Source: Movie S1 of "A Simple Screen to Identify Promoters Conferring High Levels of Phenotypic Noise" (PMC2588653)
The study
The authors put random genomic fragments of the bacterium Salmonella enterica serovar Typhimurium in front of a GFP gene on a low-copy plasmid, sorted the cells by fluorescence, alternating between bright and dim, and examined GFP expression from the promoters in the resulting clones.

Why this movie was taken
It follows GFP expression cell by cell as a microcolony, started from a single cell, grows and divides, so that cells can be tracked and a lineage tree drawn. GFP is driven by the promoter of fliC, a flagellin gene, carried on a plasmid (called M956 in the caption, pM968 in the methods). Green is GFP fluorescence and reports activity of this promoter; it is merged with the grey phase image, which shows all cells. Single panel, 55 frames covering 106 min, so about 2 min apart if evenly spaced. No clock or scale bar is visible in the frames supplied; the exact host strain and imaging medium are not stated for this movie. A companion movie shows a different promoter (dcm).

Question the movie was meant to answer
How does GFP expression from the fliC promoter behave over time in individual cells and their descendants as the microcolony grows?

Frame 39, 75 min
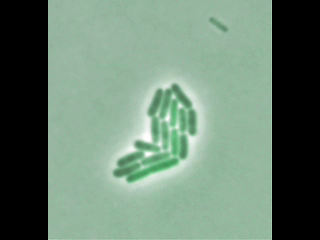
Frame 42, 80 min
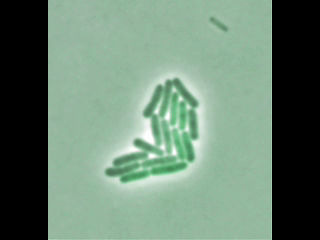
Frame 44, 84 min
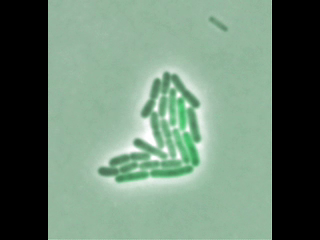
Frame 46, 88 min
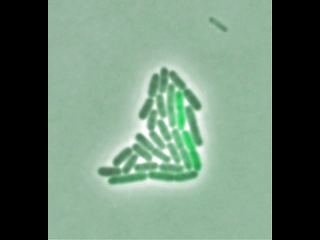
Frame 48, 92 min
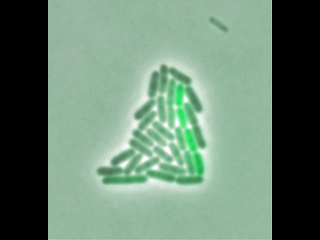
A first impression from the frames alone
Close relatives switch on nearly together some minutes after separating, with a longer delay in the second case, as if a hidden state were inherited. Seen: the right-hand sisters look dim when they part and both rise at 79-80 min. The lower-edge long cell and its sister's two daughters rise together at 94-96 min, about 14 min after their lines parted. The right-hand pair's aunt line, born at about 47 min, never rises, and neither does the inner line that shared the first burst. Inference: whatever sets the pulse probably arose in the pair's mother (about 47-73 min) and, for the lower-edge group, in the mother present at about 51-80 min. It then stayed invisible in GFP for a variable time. GFP maturation may explain the shorter delay but less easily the longer one. Unfinished hook-basal bodies, which could release FlgM when completed, are one candidate. The 94-96 min onset overlaps a focus shift, though the rise survives in the sharp views at 98 and 104 min.

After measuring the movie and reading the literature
Flagellin bursts start together in related cells
In one growing Salmonella colony, two pairs of sister cells that looked dim when they parted switched on a flagellin reporter within about two minutes of each other, once a few minutes and once about fifteen minutes after dividing; a shared inherited cause is likely but was not tested.

The decisive tests could not be run: there is one fliC tree, no upstream reporter, no flgM mutant and no maturation measurement. What follows is a pattern in two families.

The colony descends from one bright cell whose signal is diluted as it grows. Against that fading background, reporter bursts appear in families. I traced the relevant cells and measured green excess along their midlines.

The right-hand sisters are dim when they part (62 and 55 units) and flat for two more frames. Both then climb, from 78.5 and 80.5 min by threshold. At the lower edge two sisters part at about 75-79 min and fade further. At about 94 min the undivided sister and both daughters of the other rise, reaching 157-185. Thus 2 of 2 late pairs, 4 of 16 cells, start within about one frame of their sister. The earlier burst, at about 45 min, also began in two sisters in the same frame.

Some measurements weaken the case. Focus shifts just as the lower-edge rise starts, and fitted onsets spread over 91-98 min. Relatives that do not burst also drift upward by 10-40 units around then, through spill-over, defocus or weak expression, so they lack a large burst rather than any rise. The final rise is nevertheless real: by the last frame all four lower-edge descendants stand 64-91 units above those relatives.

Switching by whole sister pairs is unlikely by chance (p 0.015), but the test was chosen after seeing the tree, and timing alone gives only 1/3. A cause already present in the mother is the simplest account. The right pair's delay of 2-6 min could be ordinary expression and folding. Only the lower edge, about 15 min, asks for a longer silent state, and its fading slowed some minutes before the visible rise, so production may have begun earlier. A cue along the colony's edge or an inherited plasmid copy-number rise is not excluded. Nothing points to hook-basal bodies or FlgM in particular.

The dcm control movie has no bursts. The source paper's tree (Figure 3B) plots the matched brightening, but the passages read use it only to show fast switching. Figures S1 and S2 support the reporter, not the inheritance. The nearest paper opened describes E. coli flagellar states spanning divisions; Salmonella flagellar hysteresis is also known. What remains new is matched onset in two Salmonella sister pairs, one after a long lag.

Judgement: a real, already plotted pattern, and a new case of known pulsing. Delayed hidden commitment is a hypothesis resting on one family; a class 2 reporter beside fliC over many trees would decide it.

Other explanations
1. GFP maturation and slow build-up after promoter activation near division. Enough for the right pair. For the lower edge it needs a weak earlier start, which a check does not exclude: about 40% there.
2. Independent switching by chance. Against: sister pairs (p 0.015, post hoc). For: the timing-only test is 1/3. About 12%.
3. Local cue on the right and lower edge. For: the bright cells are contiguous along it, and kinship and position are confounded. Against: the right-edge aunt cells beside them show no large burst, nor do other edges. About 15%.
4. Inherited plasmid copy-number rise. Not tested in this movie. Against: Figure S1A gives similar noise for plasmid and chromosomal fliC reporters, and S2 ties GFP to FliC protein in sorted cells; but S1B shows different distributions. About 10%.
5. Focus, saturation or display artefact as the whole cause. Under 3%: by frame 55 all 4 lower-edge descendants exceed controls by 64-91 units. It does blur the onset time.
Rivals overlap and do not sum to one.

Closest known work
Nearest opened: PMC13716390 (eLife, passages). E. coli in a mother machine; class 2 and 3 flagellar promoters have on and off states lasting several divisions, off-to-on changes across division are analysed and inherited growth factors proposed. Same: flagellar pulses and carry-over through division. Differs: E. coli, stresses sister asymmetry, no matched onset lag in both sisters in the passages read. It cites Kim et al. 2020 (pulses) and Sassi et al. 2020 (RflP/YdiV threshold), which I did not read (recalled id PMC7002133 not open).

PMC2588653 (source, opened): same movie, timing and kinship plotted, not analysed.

PMC4173784 (passages): Salmonella flagellar hysteresis through YdiV and FliZ; no lineage timing.

PMC7909444 (passages): Salmonella fliC time lapse, ON persists a few divisions; no sister onset timing.

PMC8546535 (passages): fliC-ON/OFF time lapse for antibiotic tolerance; no sister timing.

PMC6418128 (abstract only): synchronous transcription in mammalian sisters.

Left as new: the measured near-simultaneous fliC onset in two Salmonella sister pairs, one about 15 min after parting.

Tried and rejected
Automatic segmentation merged touching cells; cells were traced by hand and interpolated. The lower-edge mother was first misplaced at frame 25 and redone. Dilution-corrected activity depends on an unknown background (decay 0.012-0.044 per min for offsets 0-45; repeated for 30-50) and neither shows nor excludes early production. A threshold onset test fired in non-bursting relatives too, so it dates onset but does not by itself separate bursting from non-bursting cells; final height does. Control subtraction did not sharpen onset. Searches for sister-synchronised flagellar onset found no direct match.

